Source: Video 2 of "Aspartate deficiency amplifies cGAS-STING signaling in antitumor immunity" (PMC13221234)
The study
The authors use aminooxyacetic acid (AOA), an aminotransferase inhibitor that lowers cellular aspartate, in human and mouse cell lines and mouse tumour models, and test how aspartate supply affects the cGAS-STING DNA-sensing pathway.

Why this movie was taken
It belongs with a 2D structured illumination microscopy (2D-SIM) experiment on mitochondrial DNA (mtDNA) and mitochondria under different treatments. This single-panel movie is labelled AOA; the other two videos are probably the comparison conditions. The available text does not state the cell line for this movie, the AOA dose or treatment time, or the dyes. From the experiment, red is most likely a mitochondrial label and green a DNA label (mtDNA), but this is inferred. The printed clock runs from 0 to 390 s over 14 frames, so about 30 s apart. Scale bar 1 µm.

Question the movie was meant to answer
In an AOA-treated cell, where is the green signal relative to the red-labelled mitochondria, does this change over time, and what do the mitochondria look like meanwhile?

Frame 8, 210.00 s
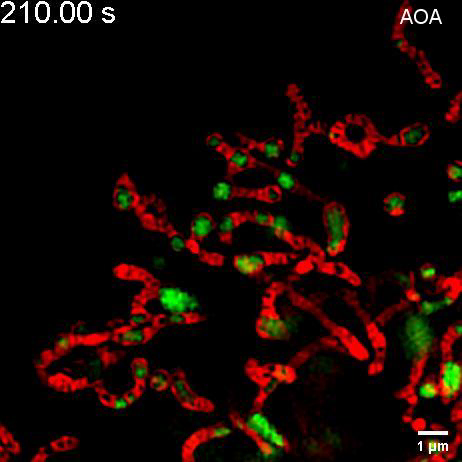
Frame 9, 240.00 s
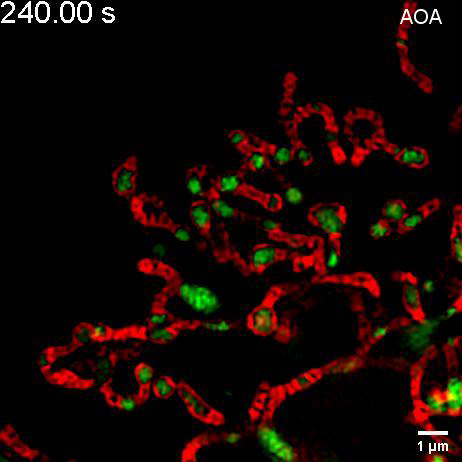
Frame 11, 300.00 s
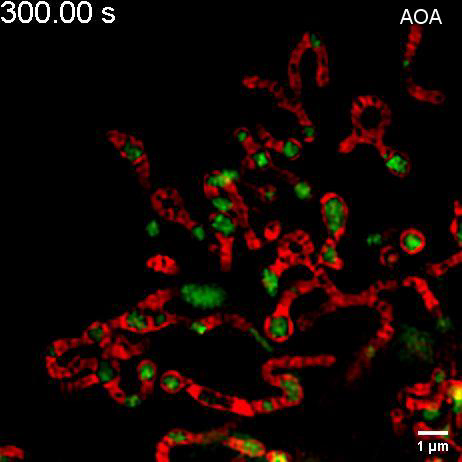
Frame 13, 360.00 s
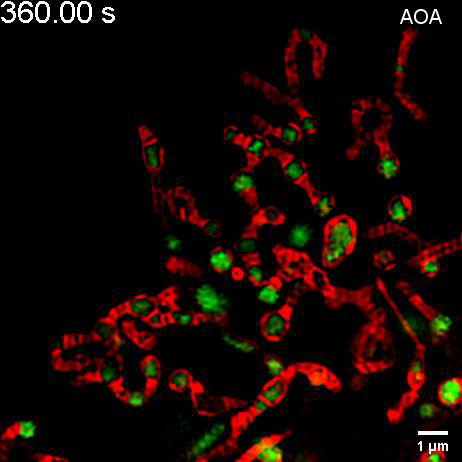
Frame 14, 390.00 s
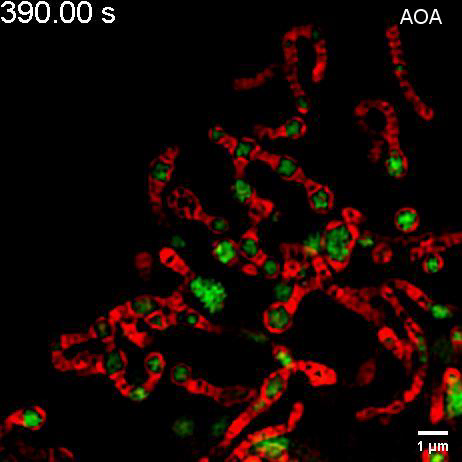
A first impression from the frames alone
A large, granular DNA-positive body with no visible envelope stays parked while the mitochondria around it rearrange. Seen: a body of about 1 µm or more, possibly arising from the granular strip at 180 s, stays within a few tenths of a µm from 240 to 390 s. Its outline changes and neighbouring tubules move, break and abut it. The earlier notes stress its missing envelope, but its immobility is a separate clue. Known: most presumed mtDNA here travels with mitochondria, and free cytosolic material should drift. Inference: it may be anchored, for example as DNA in a lysosome or on ER, as an aggregated or cGAS-bound cluster, or in a poorly labelled, docked mitochondrion. This is the movie's best candidate for mtDNA outside the labelled network.

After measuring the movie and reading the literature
Bare DNA clump persists, but is not parked
In one AOA-treated cell, one DNA-stained clump of 1.1-1.5 µm with no visible mitochondrial wall stays together for at least 2.5 minutes, but it moves about as much per frame as other DNA bodies do, and the source paper already displays it as its example of mitochondrial DNA leaving mitochondria.

What cannot be tested comes first. This is one body in one AOA cell in one movie, in a single optical plane, with no outer-membrane, matrix, lysosome, ER or cGAS marker. What the clump is, and what holds it, stay inferred.

The body itself is real. From 240 to 390 s it measures 1.1-1.5 by 0.7-0.9 µm. In 6 of 6 frames it lacks a red rim: red just outside is 1-8 of 255, against about 45-158 around enclosed bodies. The same detection finds no bare bodies in mock (0 of 129) and many with ABT-737+S63845 (129 of 265 large detections), one movie each.

The stillness is overstated. The body or its likely precursor moved 0.8-0.9 µm per 30 s from 180 to 240 s, then about 0.31 µm per frame. Other bodies over the same frames have median steps of 0.24-0.34 µm depending on the linking limit. Its six-frame spread (0.19 µm) is low, which favours the reader, but 2 of 27 other windows are as low. With ABT-737+S63845, bare and other bodies are equally slow. No anchor is needed.

It also does not visibly disperse. Green falls by almost half, then returns, which could be rotation or focus. A probable precursor is a tubule-wide strip with a thin red arc. Seven tracks seemed to switch between bare and ringed; on inspection two are convincing, two possible and three unreliable, so a missing rim is weak evidence against a mitochondrion. The dyes matter: PK Orange is partly lost on depolarisation, while SYBR Gold loads nucleoids through membrane potential. A rounded mitochondrial piece that lost its red stain would look like this; I favour that at about 40%. Yet the body never regains a rim, and big mito-bulbs nearby are brightly rimmed. Free mtDNA, or DNA in an endosome or lysosome, remains open.

The paper already uses this object: Figure 4G enlarges it at 180, 210 and 240 s as mtDNA externalization. Its supplements support release by fractionation, VBIT-4 and BAX/BAK knockout but do not examine this body. The nearest mechanism, pyrimidine-deficiency release, was reported without cytosolic nucleoids.

So the missing envelope is confirmed and published; 'parked' is not established. What remains is persistence of one cohesive body to 390 s. Outer-membrane and LAMP1 labels in 3D would test it.

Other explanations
1. mtDNA outside mitochondria as an aggregated cluster (the authors' reading), ~28%. For: no rim in 6 of 6 frames; bare bodies absent in mock and common with BH3 mimetics; under AOA, cytosolic mtDNA rises by qPCR and extramitochondrial dsDNA falls with ddC or VBIT-4. Against: those assays do not examine this body; VBIT-4 sensitivity fits VDAC-type release, hard to square with a micrometre clump (inference).
2. Nucleic acid in a lysosome, endosome or mitophagosome, ~20%. For: damaged mtDNA can pass to endosomes outside the network (PMC9640553); compact. Against: changes shape freely and may begin as a tubule-shaped strip. Untested (no LAMP1).
3. Focus or display artefact, ~12%. For: single plane, moving network, dim signal clipped to black, green falls by almost half and returns; other small bodies gain a rim later. Against: an en-face mitochondrion should show red over the green; a red-green time lag cannot persist for six frames in a slow object; best channel offset excluding the body is 2-8 px (0.07-0.31 µm), not zero but far below its size.
4. A specific anchor (ER, cGAS condensate): not needed, as its steps are ordinary, and not testable.

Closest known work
Nearest: the source paper PMC13221234 (opened) shows the same body at 180-240 s as externalised mtDNA. Left as new: only its persistence to 390 s without net loss, and the finding that its steps are ordinary.
PMC8144018 (opened passages): pyrimidine deficiency drives BAX/BAK-independent, VDAC-dependent mtDNA release; immunocytochemistry there saw no nucleoids accumulating in the cytosol, unlike this clump.
PMC9640553 (opened passages): damaged mtDNA removed outside the network through SAMM50/VPS35 endosomes; different trigger, with markers.
PMC7993880 (opened passages): stable mito-bulbs with clustered nucleoids and few cristae; those keep inner- and outer-membrane stain.
PMC6143240 (opened passages): SYBR Gold nucleoid SIM, potential-dependent loading.
PMC9907107 (opened passages): PK Mito Orange, partly lost with FCCP; large mtDNA aggregates without MICOS.
PMC10584674, PMC7478960 (abstract openings only): mtDNA release by minority MOMP in senescence; nucleoid transport at ER contacts.

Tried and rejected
Immobility as a special clue: rejected, steps ordinary at all five linking limits tried, and the likely same object moved 0.8-0.9 µm per 30 s before 240 s. The low RMS does go the reader's way (2 of 27 other windows as low) but is one object. My own count of 7 of 23 bare-to-ringed tracks: cut to 2 convincing after inspection. Global drift: under 4 px per frame. Channel misregistration: offset non-zero (2-8 px) but cannot explain six frames. Threshold-driven centre: stable. Sharpness of body against field: uninformative, dominated by background and edges. Rim measure checked on visibly ringed bodies and mock, where 128 of 129 score at least 0.8. 'Bare means immobile' in ABT-737+S63845: no difference.

